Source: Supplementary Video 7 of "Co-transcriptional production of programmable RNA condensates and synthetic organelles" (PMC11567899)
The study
The authors design star-shaped RNA strands (nanostars) that fold while being transcribed from DNA templates by T7 RNA polymerase, and study how they behave in bulk solution and in synthetic cells. No living cells are filmed: the "synthetic cells" are water-in-oil droplets holding the transcription mixture and templates. Nanostars A and B carry different kissing loops at their arm ends, each designed to bind its own kind and not the other.

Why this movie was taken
Both nanostars are transcribed together in synthetic cells, with the template ratio varied. Five panels, left to right: [A-T]/[B-T] = 0.25, 0.50, 1, 2 and 4 (A-T and B-T are the templates). Red: malachite green bound to an aptamer in A. Cyan: DFHBI bound to the Broccoli aptamer in B. Epifluorescence, contrast enhanced, 30 °C. A frame every 15 min for 10 h, then every 30 min; the clock runs to 48 h 30 min. Time 0 is the start of imaging, 1–2 h after mixing. Scale bars 50 µm.

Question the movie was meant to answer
How are the two RNAs distributed inside the synthetic cells over time, and does this depend on the template ratio?

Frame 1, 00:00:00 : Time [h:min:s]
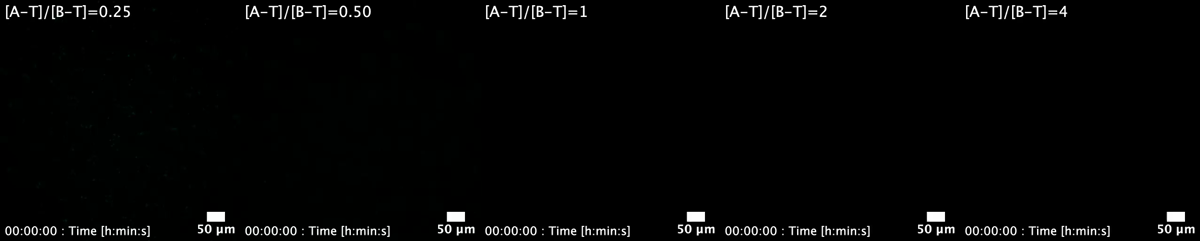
Each synthetic cell is a water-in-oil droplet holding T7 RNA polymerase, nucleotides and two DNA templates, a closed transcription reactor with no translation or metabolism. The polymerase copies the templates into RNA strands that fold as they emerge into nanostars A and B. Kissing loops at the arm tips pair with loops of the same design, so each star can bind several partners, and above some concentration such multivalent networks should condense into RNA-rich droplets. Because A loops should ignore B loops, the two RNAs are expected to form separate condensates, as other kissing-loop RNA nanostars do (PMC11289419), and changing the template ratio from B-rich to A-rich tests whether supply sets the amount and arrangement of each. The folded aptamers report the RNA: A makes malachite green fluoresce, and B does the same for DFHBI through Broccoli.

At the start, B has probably just begun to condense where its template is most favoured: at 0.25, extremely faint specks sit in small groups, probably tiny B condensates sharing a synthetic cell. At 0.50 there is only a structureless glow, probably dilute Broccoli signal or background, and no condensate can be recognised at 1, 2 or 4. Transcription has probably begun everywhere, since mixing was 1–2 h earlier, so darkness means RNA below this display's threshold rather than none.

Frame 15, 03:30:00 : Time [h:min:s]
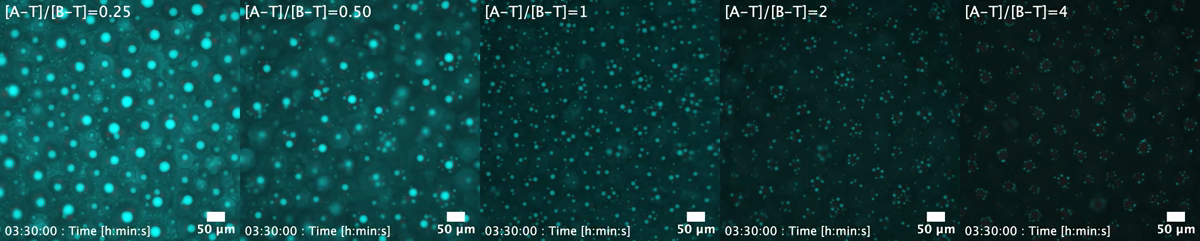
Transcription has pushed nanostar B past its condensation threshold, sooner and further where B template is more abundant. At 0.25, Broccoli signal gathers by 15–30 min into ragged clusters of specks, typically one main cluster per synthetic cell. These compact into rounded bodies over the next hour or two, absorb some small neighbours and keep growing and brightening. Such rounding suggests that kissing loops break and re-form, letting surface tension reshape a viscous, liquid-like network while new RNA feeds it.

With less B template, B appears later and stays in several small condensates per synthetic cell. At ratio 4, A has condensed too, by about 2:45: faint malachite green signal fills one irregular, lobed mass per synthetic cell, and B spots sit around its rim and in its notches, so the two RNAs condense apart from early on. Even at 0.25, small faint A bodies flank the large B bodies. A lying between B spots probably hinders their fusion: in the paper's companion film of a non-sticky A at ratio 1 (Supplementary Video 8), B forms one main round body per synthetic cell by 3:30, whereas here at ratio 1 it is still many small spots. The weaker malachite green signal need not mean less A, since the dyes differ in brightness.

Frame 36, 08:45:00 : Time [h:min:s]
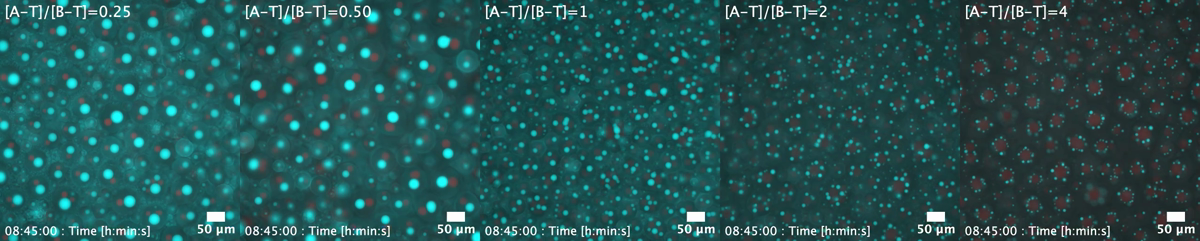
Nanostar A now catches up, and each RNA merges with its own kind while remaining separate from the other. At 0.25, two B condensates that touch at 4:30 form an oval by 5:15 and a sphere by 6:00, so B behaves as a slow liquid. A's faint patches meanwhile gather into a rounded, brighter body, usually one beside each large B body. A and B stay close or touching for hours without visibly mixing, as expected if kissing loops pair only within each design. The large B bodies now change little in size, and their Broccoli signal levels off after about 5:00, so most B growth there came earlier. At 0.50, clustered B bodies fuse into one main body by about 6:45, with A beside it, so this mixture reaches the same arrangement later.

At 4, the balance reverses: A's lobed mass becomes a broader, brighter body in the middle of the group, with small Broccoli spots around its edge. These B spots persist for hours although B can fuse within about 1.5 h, strengthening the idea that intervening A holds them apart for now. At 1 and 2, B brightens but remains in many small condensates with A patches lying between them; at 1, a few neighbouring B condensates begin to touch and elongate by 8:45.

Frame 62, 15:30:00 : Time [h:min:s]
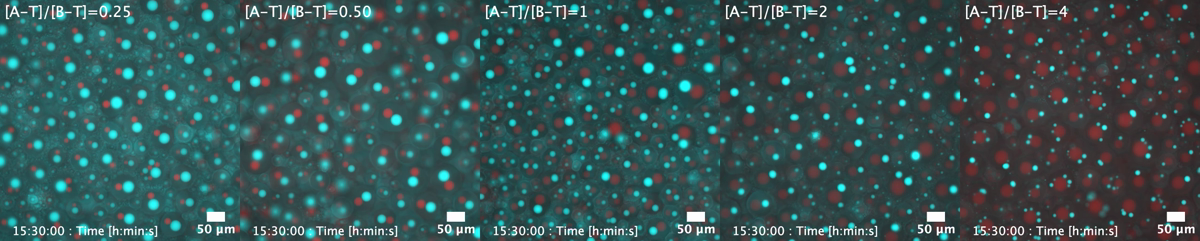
The two RNAs now sort into a few large condensates each at every ratio, so the many-spotted patterns were slow stages on the way there. At 4, each A mass becomes a smoother, brighter sphere, and the B spots ringing it go from typically about five, with more around the largest A and still there at 11:00, to about one to three by 15:30. They gather on one side, touch and fuse: in one synthetic cell a chain of B condensates at 14:30 is a single elongated body an hour later. B thus probably slides along A's edge until neighbours meet, so A delays B's fusion without preventing it.

B coarsens by about 11:00 at 1, then at 2, and last at 4, so more A or scarcer B slows it. Rounded A bodies now stand beside B at 1 and 2, and A brightens at 0.25 and 0.50 while B barely changes. At 0.50 the A–B pairs also swing around each other, typically by about 50° per half hour from 12:00, far more than at the other ratios; flow or droplet rotation in that sample is a likelier cause than the RNA. A and B still do not visibly mix, and their relative sizes follow the template ratio.

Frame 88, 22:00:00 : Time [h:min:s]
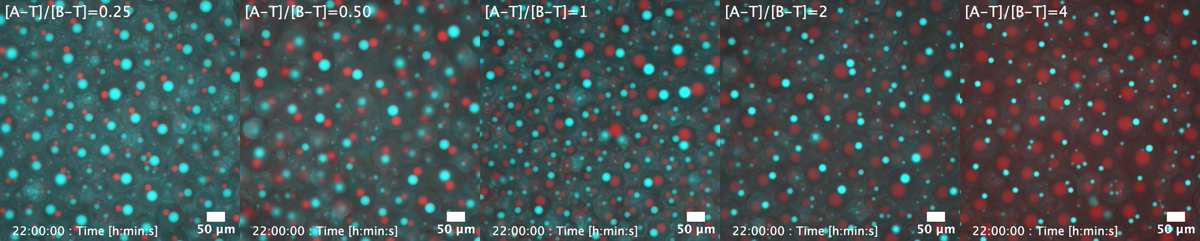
At ratio 4, B is still liquid-like after more than 15 h, but coarsening is running out. Beside one large A sphere, three B condensates gather by 16:30, form an oval by 17:30 and round up by 18:30, about as fast as the early fusions at 0.25, so B has not visibly hardened. Most fusions finish by then. Later ones are rare: in one synthetic cell two B bodies close at 20:30 are a single round body by 22:00. Others keep two or three B bodies side by side to 22:00, probably because the remaining bodies seldom meet.

Narrow gaps separate some B bodies from A, so sliding along A's edge, suggested earlier, need not be the only route. Settling of dense RNA into the curved droplet bottom could also bring neighbours together. At 0.50, A–B pairs keep turning around each other by roughly 50° per half hour without mixing.

Malachite green signal keeps rising by a similar proportion at every ratio, about a fifth to two fifths over this interval, while A spheres barely enlarge and B changes little. A may be still accumulating, or binding more dye. A and B still do not mix.

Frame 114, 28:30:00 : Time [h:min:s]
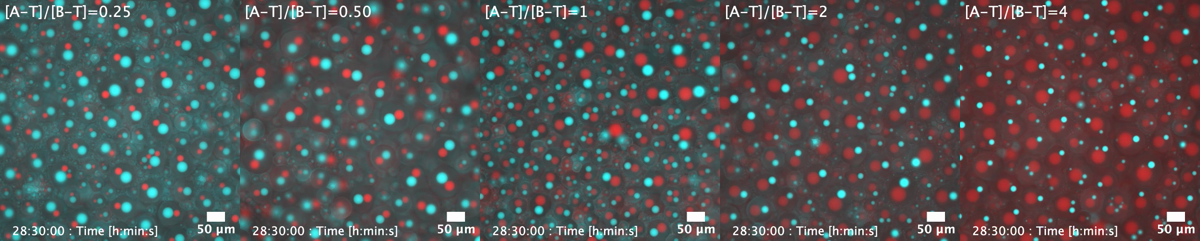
Fusion is now rare but not over, so both RNAs are still liquid-like a day in. At 2, two B bodies beside one A sphere meet at about 23:30 and are one round body by about 24:30. At 1, the two small A bodies in one synthetic cell join by about 25:00, and their two B neighbours merge between 25:30 and 26:30. Elsewhere the arrangement holds, with sizes still ordered by template ratio. At 4, I can follow the same B bodies beside the same A spheres for 6.5 h without a clear fusion, and close B pairs stay two, probably because they never make full contact, perhaps resting at different heights.

The pairs also keep moving. At 0.50 they turn around each other by typically 35–40° per half hour, and at 1 a large A body and its B neighbour make about half a turn since 22:00, at a steady distance and without mixing.

Malachite green signal still creeps up in A at every ratio, without visible enlargement of the spheres. In the paper's companion film (Supplementary Video 8), a non-sticky A that never condenses also brightens throughout 48 h, so tighter packing is not needed; slow dye binding, aptamer folding or continued A synthesis could explain it. Large-scale growth appears over, probably because transcription has slowed or stopped.

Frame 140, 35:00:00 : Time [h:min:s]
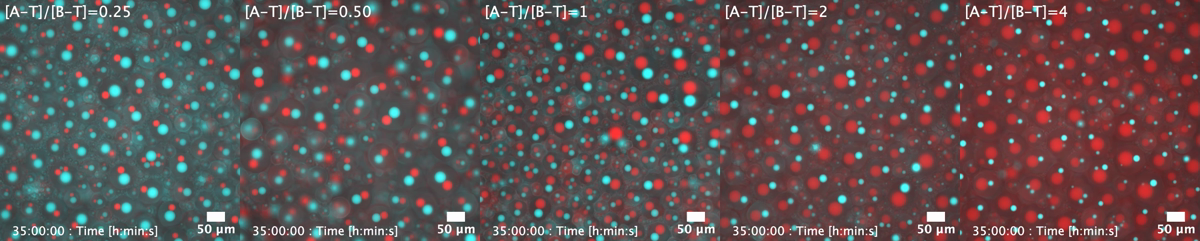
B is still liquid-like after 30 h. At 4, two B bodies that had sat apart beside one A sphere since before 22:00 come into contact at 30:00, are joined at 30:30 and form a single round body by about 31:30, as fast as the fusions of the first day. The merged body keeps roughly the summed Broccoli signal, so this is fusion rather than loss of one body. Other close B pairs at 4 stay two with almost the same spacing, so what holds them is probably lack of contact rather than hardening. I see no new condensate at any ratio, and A and B still do not visibly mix.

Motion continues, unevenly. At 0.50 the A–B pairs turn by typically about 35° per half hour, and at 1 the large A body and its B neighbour turn nearly three quarters of a revolution, in the same sense as before. At 2 and 4 most pairs hardly turn.

A's malachite green signal rises most clearly at 1, 2 and 4 while the spheres barely enlarge; at 0.25 and 0.50 A begins to reach the display's ceiling. With Broccoli signal in B bodies steady, ongoing dye binding or slow aptamer maturation in existing A remains plausible, though more A RNA is not excluded. The haze around the spheres brightens too at 2 and 4; it could be dilute A, but out-of-focus light would look the same.

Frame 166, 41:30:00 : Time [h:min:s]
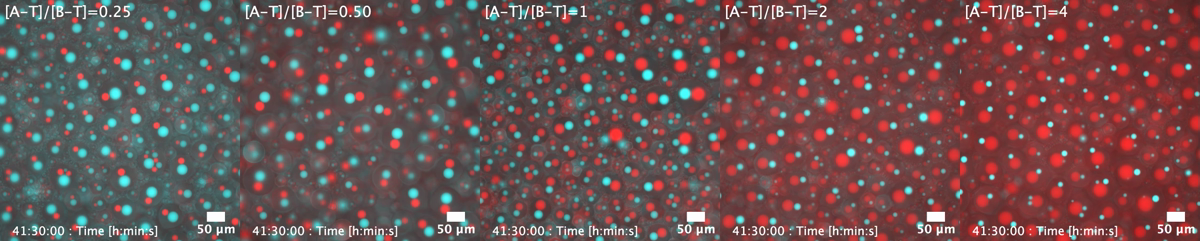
B still fuses when its bodies meet, and many condensates have not stopped moving. At 2, two small B bodies beside one A sphere are separate at 39:30, touching at 40:00 and a single body from 40:30, so B remains liquid-like after 40 h and scarce contact, not hardening, limits coarsening. At 1, the large A body and its B neighbour turn about three quarters of a revolution around each other since 35:00, always in the same sense, yet they keep similar sizes, a steady distance and a sharp boundary. Such a sustained one-way turn suggests steady flow or rotation of the synthetic cell rather than random jostling. At 0.50 pairs keep turning by typically about 40° per half hour.

At 2, the whole field shifts between 39:00 and 40:30, yet most groupings survive: one A sphere keeps its two close B bodies, and other pairs keep their arrangement.

A's malachite green signal keeps rising, most clearly at 2 and 4, with little enlargement, while Broccoli signal in B bodies stays roughly steady; at 0.25 and 0.50 A is too near the display's ceiling to judge. That again fits slow dye binding or aptamer maturation, though brightness alone cannot exclude fresh RNA.

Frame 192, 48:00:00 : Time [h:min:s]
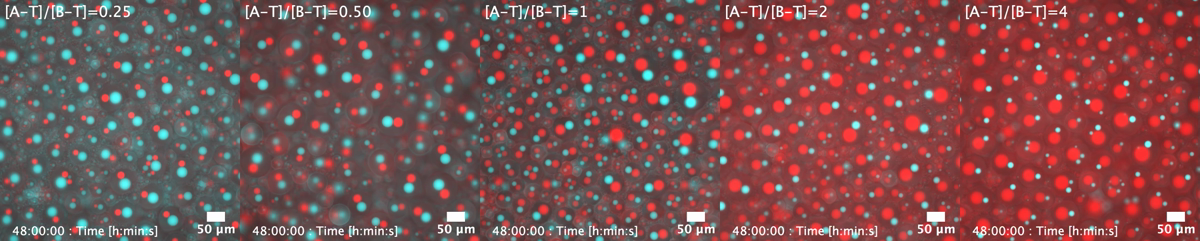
Both RNAs remain demixed to 48 h, in a long-lived arrangement that still permits motion. At ratio 1, the large A body and its B neighbour turn by about another quarter turn in the same sense, more slowly than before, without mixing or clearly changing size. Whether B slides along A or the pair turns together remains unresolved. At 0.50 many pairs still turn visibly within half an hour. At 2, the field drifts but groupings survive, including the A sphere with two close B bodies while it stays in view. I see no clear fusion in this interval, so B's fluidity was last shown at 40:30.

One blurred pair at 2, its B looking like a diffuse speckled patch, sharpens by about 45:00. Because A sharpens with it, the pair probably moved into focus rather than freshly condensing.

A's malachite green signal keeps rising at 2 and 4 until much of each sphere reaches the display's ceiling, while Broccoli signal holds, again fitting slow dye binding or aptamer maturation. Malachite green signal over B bodies only matches the surrounding haze, so no A build-up in B is visible. Overall, template ratio sets the relative amounts of A and B and the coarsening route, while the end state is the same: separate, neighbouring condensates, consistent with loop selectivity.

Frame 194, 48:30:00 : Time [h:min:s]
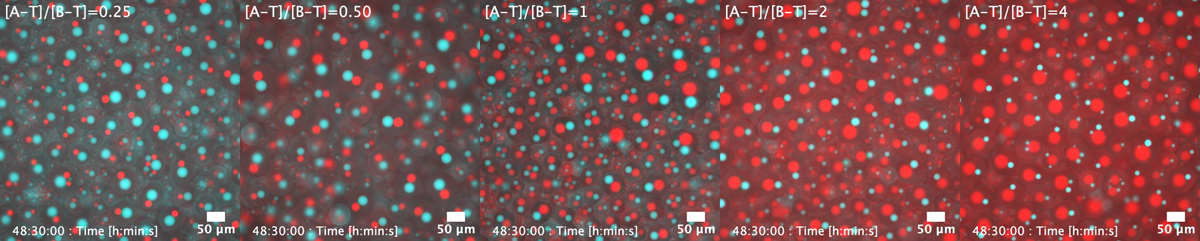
Several A–B pairs at ratio 0.50 still reorient within this half hour, so the settled RNA condensates remain mobile at the end of the movie. In two synthetic cells whose outlines barely move, A and B exchange sides, about a half turn, while remaining next to each other. Other pairs turn by roughly a quarter or hardly at all, so a shift of the whole field cannot explain this. Flow inside a droplet or rotation of the droplet itself probably carries each pair. In the two exchanges A and B turn about a nearly fixed shared centre, which fits settling at a common low point or weak adhesion, but smooth spheres cannot show whether they slide or turn as one.

This is the same restless turning seen at 0.50 since the pairs formed, and it causes no visible mixing. Elsewhere arrangements and brightness barely change, and I see no fusion. At every ratio the RNAs finish as separate, usually neighbouring condensates, with template ratio setting their relative sizes.

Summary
T7 RNA polymerase copies two templates inside each synthetic cell, and the RNAs fold into nanostars that kissing loops can link into condensed networks. At 0:00 only faint B specks at 0.25 are visible. B condenses first where its template is abundant: at 0.25, ragged Broccoli clusters stand out by 0:15–0:30, then round up and fuse by 3:30. By 8:45, A bodies stand beside B at 0.25, while at 4 small B spots ring a central A mass that was already present, lobed, by 2:45. Between about 11:00 and 18:30 the many-spotted patterns coarsen into a few large bodies. Fusion then becomes rare but does not stop: B pairs merge at 2 (23:30 to 24:30 and 39:30 to 40:30), at 1 (25:30 to 26:30) and at 4 (30:00 to 31:30), each within about 1–1.5 h, so B stays liquid-like past 40 h. There is no visible mixing, although many A–B pairs at 0.50 and some at 1 keep turning around each other. Malachite green signal in A keeps rising after B's Broccoli signal has levelled off. Large-scale growth ends early, probably as transcription slows.

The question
The two RNAs end in separate, usually neighbouring condensates within each synthetic cell at every ratio, and this persists to 48:30. Template ratio changes their relative sizes, from large B with small A at 0.25 to large A with small B at 4 (28:30 to 48:30). It also changes the route: few large B bodies early at 0.25, many small B condensates with A between them at 1 and 2, and B rings around A at 4 (8:45). The movie answers clearly for arrangement and relative size, but only partly for RNA amounts, because the dyes differ in brightness and contrast was enhanced. Demixing fits loop selectivity: malachite green signal over B bodies only matches the haze, and in the paper's companion film (Supplementary Video 10) enough added linker RNA puts both signals in one body. Epifluorescence cannot exclude slight mixing.

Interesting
First, A brightens for tens of hours with little enlargement while B's signal holds (22:00 to 48:30). A non-sticky A that never condenses brightens over 48 h too (Supplementary Video 8), so denser packing is not required. Slow malachite green binding or aptamer maturation seems likely, with moderate confidence, but continued A synthesis is not excluded. Adding polymerase inhibitor or DNase at 20 h, swapping the aptamers and measuring RNA by gel would separate these.

Second, at 4, B persists as rings of small spots around A until about 11:00 to 15:30. Intervening A probably delays fusion, with moderate confidence: at ratio 1, B forms one main round body per synthetic cell by 3:30 if A is non-sticky (Supplementary Video 8), but stays many-spotted here until about 11:00. Scarce B may add to this at 4. Varying A template at fixed B template, with confocal imaging, would test it.

Third, A and B stay adjacent while pairs at 0.50 turn by typically 25–60° per half hour from 12:00 on, and one large pair at 1 makes more than two full turns in one direction between 22:00 and 48:00. Pairs at 2 and 4 hardly turn. The motion is clear, but its cause is not: droplet rotation or internal flow is likely, and settling at a shared low point or weak adhesion could keep partners together. Density matching or inverting the sample would test settling; photobleached marks would show whether pairs slide or turn together.

